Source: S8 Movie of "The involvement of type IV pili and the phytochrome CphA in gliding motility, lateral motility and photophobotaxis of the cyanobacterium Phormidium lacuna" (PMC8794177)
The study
The authors insert a kanamycin resistance cassette into genes of the type IV pilus apparatus, and into a phytochrome gene, of the filamentous marine cyanobacterium Phormidium lacuna. They compare mutants with wild type on agar, in liquid medium and in light from below.

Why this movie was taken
It is one of a series of liquid-culture recordings, one per strain. This strain has the cassette in pilN, which encodes a proposed inner-membrane component of the pilus machinery; PCR indicated that all chromosome copies carry the insertion. Filaments were grown without kanamycin for 5 days, cut and separated with an Ultraturrax rotating knife, and placed in a Petri dish without agar. Single panel, transmitted-light colour microscopy, 10x objective, no fluorescent marker; the green is taken to be the filaments' natural colour. Recordings were about 30 s long, not time lapse; about half of the file's frames are duplicates. No clock or scale bar is visible in the frames supplied.

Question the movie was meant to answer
Do filaments of this mutant move in liquid medium, and if so, how and how many of them?

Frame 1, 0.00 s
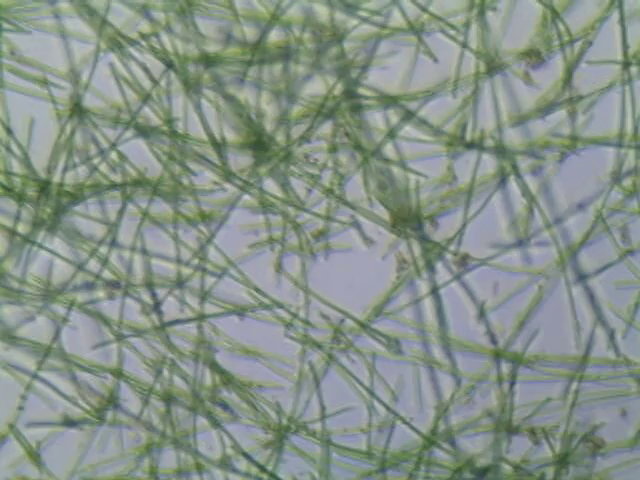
Phormidium lacuna grows as unbranched filaments, chains of cells joined end to end, and here their photosynthetic pigments supply the contrast. In other filamentous cyanobacteria, type IV pili are thought to drive gliding: ATPases extend and retract pilin fibres, which grip a surface and haul the chain along its axis, often aided by secreted polysaccharide. PilN is proposed to sit in the inner membrane, helping to couple the motor side to the outer-membrane pore, so disrupting it should disable the pili. With no agar beneath them, filaments could pull mainly on the dish or on each other, so the recording asks whether any motility survives without an intact pilN.

The mutant has grown into a dense, well-pigmented population, so losing pilN does not prevent growth. Most filaments are straight or gently curved and cross at many angles; several converge on dark knots, so they still tangle or adhere despite the rotating knife. Short pieces and free ends among long filaments probably reflect that cutting. Blurred filaments above or below focus show a layered mesh, where contact with neighbours is plentiful. One frame cannot reveal movement; active gliding should appear as individual filaments sliding lengthwise past their neighbours, whereas drift would carry neighbours together.

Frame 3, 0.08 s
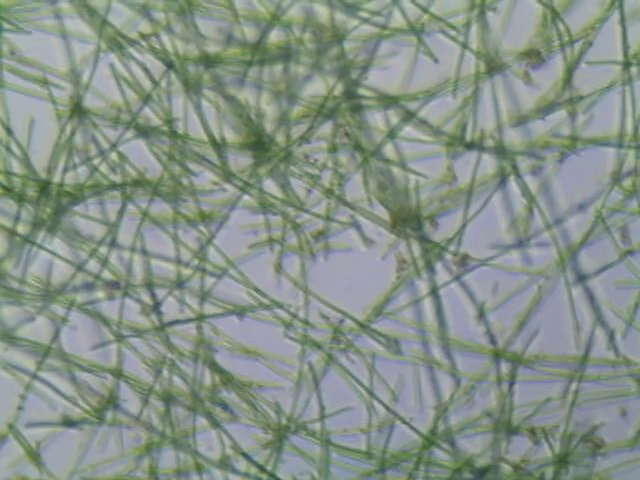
The filaments have not visibly changed in these 0.08 s. Free ends, crossings and the dark knots keep their positions relative to one another, and no filament slides past its neighbour or bends. That does not yet tell us whether the pilN mutant is immotile. Related filamentous cyanobacteria glide at up to roughly a few micrometres per second, so even an active filament would advance well under a micrometre in this time, probably too little to see at this magnification.

The stillness does argue against rapid whipping of free ends or fast flow of the medium through the mesh, so the culture appears settled. The tangled filaments probably also brace one another against drift. The useful test comes over the following seconds, when a working pilus motor should carry individual tips along their own axes.

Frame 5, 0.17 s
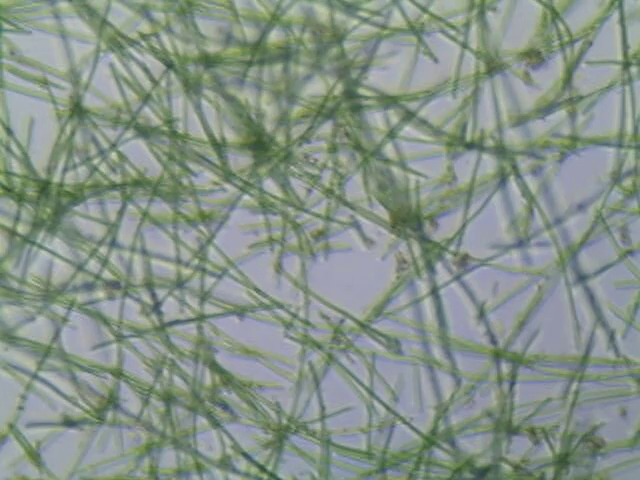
The mutant filaments again show no visible displacement. Free tips bordering the open gap, the filaments crossing it and the small clumps attached near the dark knot all keep the same spacing, and no filament slides, bends or pivots about a crossing.

At 0.17 s this is still what either a pilus-deficient or a slowly gliding population would look like, particularly as many of the file's frames are duplicates, so it is not yet evidence that losing pilN abolishes motility. It slightly strengthens the view that the mesh is mechanically quiet: even short, apparently free pieces in the gap, which should be among the easiest to carry along, do not drift. They may be resting on the dish or held by neighbours outside the focal plane. With so little passive motion, a tip advancing along its own axis later should be easy to attribute to the filament itself.

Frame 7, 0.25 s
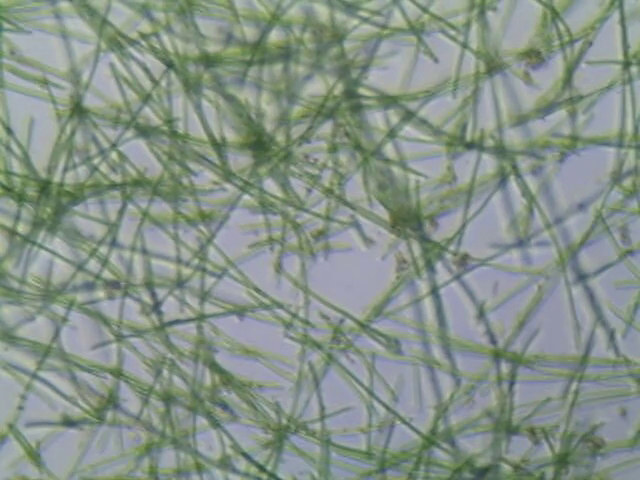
The pilN mutant filaments still show no resolvable movement. Around the dark knot and the bundle of nearly parallel filaments beside it, free tips, crossings and a short isolated fragment lying in an open space all keep their relative positions, with only a slight change in sharpness that is no larger than frame-to-frame variation.

The parallel bundle is informative because its filaments lie side by side, where pili or secreted slime could act between neighbours, yet none slides along another. This shows close contact without visible sliding, but a quarter of a second is too short to separate a disabled pilus motor from slow gliding or a pause between reversals, so immotility remains unproven.

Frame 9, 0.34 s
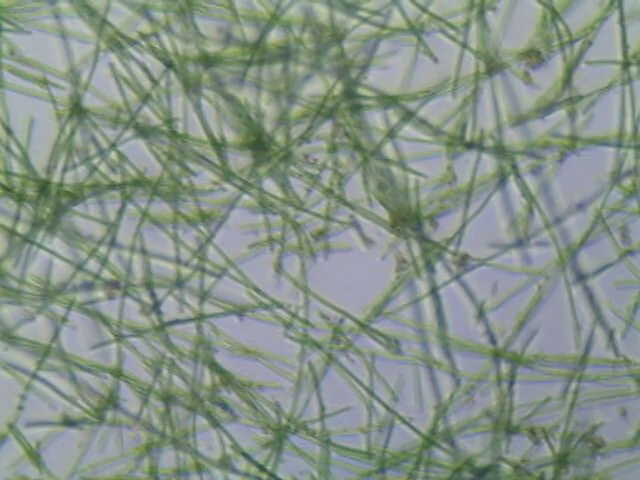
The pilN mutant filaments again do not visibly move. In the dense part of the mesh, the star-like crossing, the free tip projecting into a gap beside it and the curved strand running out of the large tangle all keep their positions relative to one another, and the slight differences in sharpness are no more than frame-to-frame variation.

The curved strand stays bowed without straightening or bending further. If these filaments are springy, as related cyanobacterial filaments are, neighbours or adhesive slime probably hold it in place, though it could also have grown into that shape. Either way, no net force is visibly rearranging the mesh on this timescale. A third of a second is still too short to tell a disabled pilus motor from slow gliding, so the result continues to show a settled culture rather than proving immotility.

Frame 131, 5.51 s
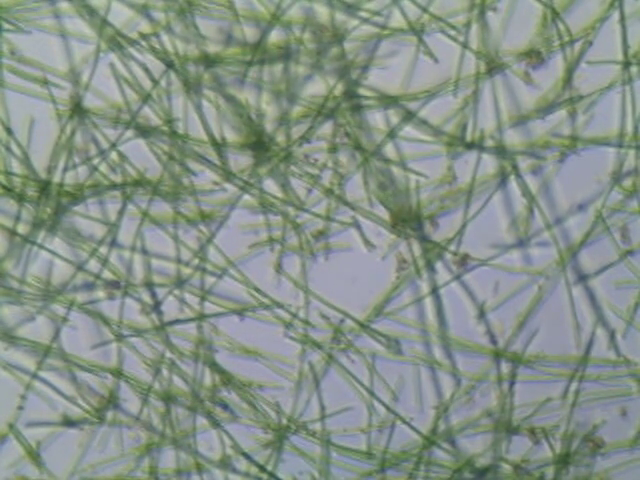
The pilN mutant filaments mostly hold their places over these five seconds, the first interval long enough to test for gliding, but a few shift slowly sideways. A blurred filament left of the open gap moves across its own axis by about half a filament width, and a dark strand beside the bundle below the knot shifts by about a quarter. Their neighbours stay put, so the dish or stage did not move. Both lie outside the sharpest focal layer, where a filament is probably less well held.

None of the free tips examined slides lengthwise. In the study's wild-type recording, tips visibly advance along their own axes and most filaments change position within a few seconds, so sustained gliding of that kind is not evident here. This fits a pilus machine that cannot deliver traction without intact PilN, probably because the alignment complex in the inner membrane no longer links the motors to the pore (PMC12288463). The slow sideways shift could instead be settling, weak flow or release of a bent filament, none of which needs pili. The small isolated fragment stays still, but it may be stuck to the dish, so it does not rule out flow.

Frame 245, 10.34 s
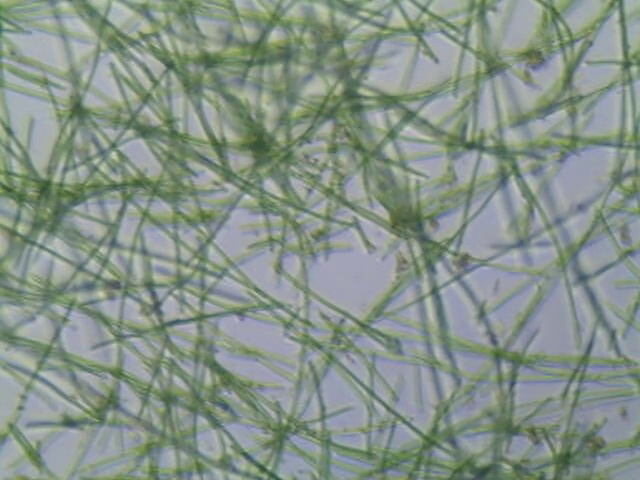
The blurred filament left of the open gap keeps moving sideways, by about another half filament width in five seconds, and it also looks darker and more distinct along part of its length. A change of focus together with a sideways shift means that it is probably moving in depth as well, as a filament settling or tilting in liquid would. The strand below the dark knot continues the same way, more slowly, and an upright filament below the first also creeps sideways. The sharp free tips around the gap and the long filaments crossing below it keep their spacing.

The movers do not travel in one common direction and their neighbours are still, so flow sweeping through the whole mesh is unlikely. No filament examined slides along its axis, pauses and reverses in the way expected of gliding. A pilus machine without traction remains a good explanation for the missing gliding, although the movie shows only the movement and not the pili. Tethering in the tangle may also hold many filaments, while a few loosely held ones give way.

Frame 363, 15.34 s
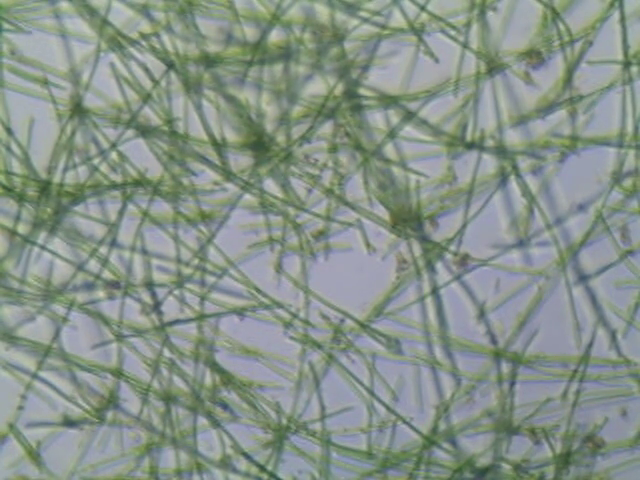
A few pilN mutant filaments go on rearranging while most of the mesh stays still. The blurred filament left of the gap moves sideways by nearly another half width. At the gap's upper edge a short piece begins to swing toward upright, and its upper end draws away from the filament tip it had been lying against, so it is not pivoting about a fixed point. Tips bordering the gap and the star-shaped cluster below it hold their spacing.

The pace is informative. If a filament is a few micrometres wide, as is typical of this group, the fastest mover covers only a fraction of a micrometre per second, and it goes across its axis, where gliding would carry it along the axis. The short piece could be losing a weak adhesion or slipping off its neighbour; a pull by pili is possible but nothing here reports one.

Damage from the rotating knife could also stop filaments from gliding whatever their pili can do. Even pigmentation and largely intact outlines argue against widespread lysis, and wild type prepared the same way still glides, so cutting alone need not abolish motility.

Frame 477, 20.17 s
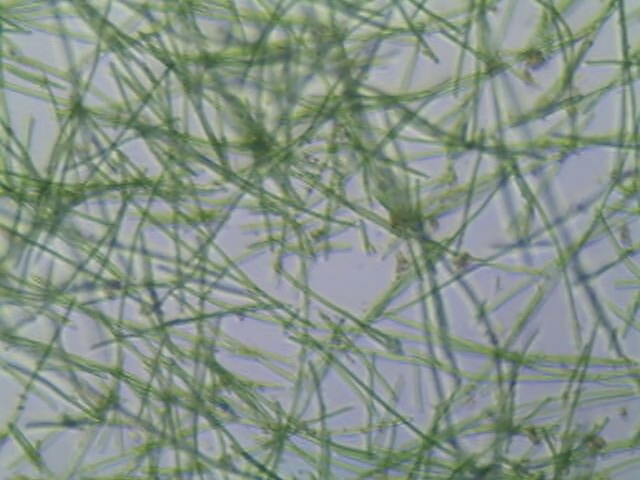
The short piece at the gap's upper edge now swings further toward upright, with its upper end clear of the neighbouring tip, and its forked lower end changes focus as it turns. It is therefore rotating in depth as well as in the plane, as a loosely held fragment in liquid can. The blurred filament left of the gap is still shifting sideways but has slowed at one end, and the moving strand beside the parallel bundle below the dark knot has nearly stopped along its lower part. The sharper filaments crossing it keep their contacts, and no free tip examined advances or withdraws along its axis.

Most of the movement is in blurred filaments above or below the sharp layer. Those pressed into the tangle or against the dish are probably braced, and those with free space beside them can yield to small forces.

The knots neither tighten nor loosen, so no visible net pulling is gathering filaments into them. They probably persist through entanglement and sticky secreted material, which need not require pilus retraction. The movie cannot say whether pilus fibres are missing, unable to retract or unable to grip.

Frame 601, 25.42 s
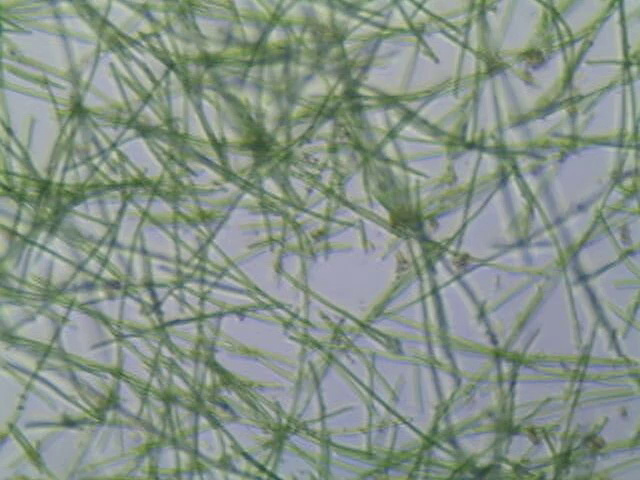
The rearrangement is dying down. The blurred filament left of the open gap comes to rest at about 23 seconds, after crossing roughly one and a half to two of its own widths, and the strand beside the bundle below the knot barely moves. The short piece at the gap's upper edge is still turning slightly, and an upright filament below the gap still creeps. Elsewhere the mesh holds its spacing, with no filament seen gliding along its axis.

Movement that ends while neighbours stay still suits a filament that has reached a new support or run out of stored bend, although a motor that stalls would look the same. Cyanobacteria commonly carry many chromosome copies per cell, some 20 to 90 in this species (PMC7292380), and leftover intact pilN could have let some filaments glide. The lack of any visible glider fits the PCR evidence that every copy carries the cassette; the slow sideways movers do not contradict it, since such motion needs no pilus.

It does not prove that PilN alone is responsible. In nearly all cyanobacteria pilN lies in a cluster with pilM, pilO and pilQ (PMC12288463), so if that holds here the cassette could also reduce expression of neighbouring genes, including the one for the outer-membrane pore. Restoring pilN alone would be needed to tell these apart.

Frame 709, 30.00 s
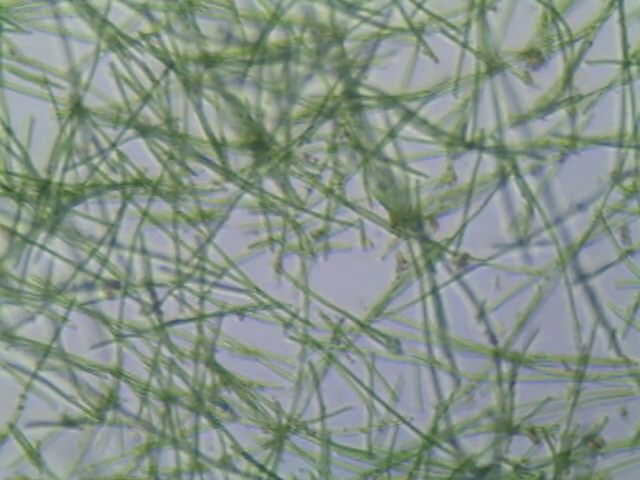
The pilN mutant mesh is at its quietest in these last five seconds. The filament left of the gap stays where it came to rest and the strand below the dark knot barely changes, while an upright filament below the gap still creeps and, at the far side of the mesh from it, one side branch closes up against its neighbour. Over the half minute about a dozen filaments or pieces have shifted or swung sideways by up to about two widths, and the rest have kept their places.

Sideways swinging is worth looking for in liquid, because a filament without a firm surface could be swung or bowed by pili that grip a neighbour. It does occur here, but it is slow, limited to a few loosely held filaments and mostly accompanied by a change of focus, so settling or release from the tangle explains it at least as well as pulling. None of the filaments examined glides lengthwise. Probably the pili cannot deliver useful traction without PilN.

Loss of gliding would leave growth intact but limit the filaments' ability to spread or reach better light. Movement slow enough to need minutes of filming, tethering and effects on neighbouring pil genes are not excluded by this movie alone.

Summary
Gliding in related filamentous cyanobacteria is thought to depend on type IV pili that extend, grip and retract; PilN belongs to the complex that aligns the inner-membrane motor with the outer-membrane pore (PMC12288463). The pilN mutant forms a pigmented, layered mesh, so it grows without intact pilN. From 0 to 0.34 s nothing resolvable moves, which is too short to test gliding.

Over 30 s most filaments, crossings and knots hold position, but about a dozen filaments or pieces shift or swing sideways. The clearest is a blurred filament left of the open gap, which moves from the start of the recording, first hidden by overlap with a neighbour, and stops at about 23 s after crossing one and a half to two of its own widths. A strand below the dark knot moves early and slows. A short piece at the gap's upper edge turns by roughly 20 degrees, mainly after 10 s, as its upper end leaves the tip it lay against. Still neighbours exclude stage drift, and the rearrangement fades toward the end.

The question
Most filaments of this mutant do not visibly move in liquid. About a dozen do, slowly and mostly across their axes, and no lengthwise gliding is seen in the filaments examined; very slow gliding or gliding hidden in the dense tangle cannot be excluded. In the study's wild-type recording nearly every part of the field changes within about three seconds, and tips slide along their own axes by several filament widths. The pilN culture changes least of the five liquid recordings compared (wild type, pilB, pilM, pilN, pilQ), although each is a single field and they differ in density and tangling.

Whether the remaining movement is active is unresolved. In the pilB recording, a mutant in the pilus-extension motor, whole clumps drift and filaments shift, so substantial movement in liquid does not by itself demonstrate working pili. Settling, weak local flow or release from the tangle could explain the slower shifts here.

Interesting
1. The filament left of the gap travels at a fairly steady pace for about 15 to 20 s and then stops, while other movers slow from the start or begin late. Simple elastic recoil should be fastest at first, so it suits some movers better than this one; steady settling until the filament meets a support is a good guess, since its focus changes as it moves. A weak residual pull is not excluded. Track many filaments in depth for minutes in live, killed and wild-type cultures.

2. The short piece at the gap's upper edge both turns and separates from the tip it touched, and its forked end changes focus. The movement is clear; its cause is not. It could be losing a weak adhesion, perhaps slime, and tilting in the liquid. Film at higher magnification, stain polysaccharide, and test enzymes that digest it.

3. Dark knots persist after cutting, and strands converge on them without visible tightening. Cohesion may therefore not need ongoing pilus pulling, although static pili or regrowth around old tangles could contribute. Persistence over 30 s is certain; the mechanism is a guess. Compare knot formation after cutting in wild type, this mutant, a strain lacking the pilin, and a pilN-restored strain, which would also test effects on neighbouring genes.

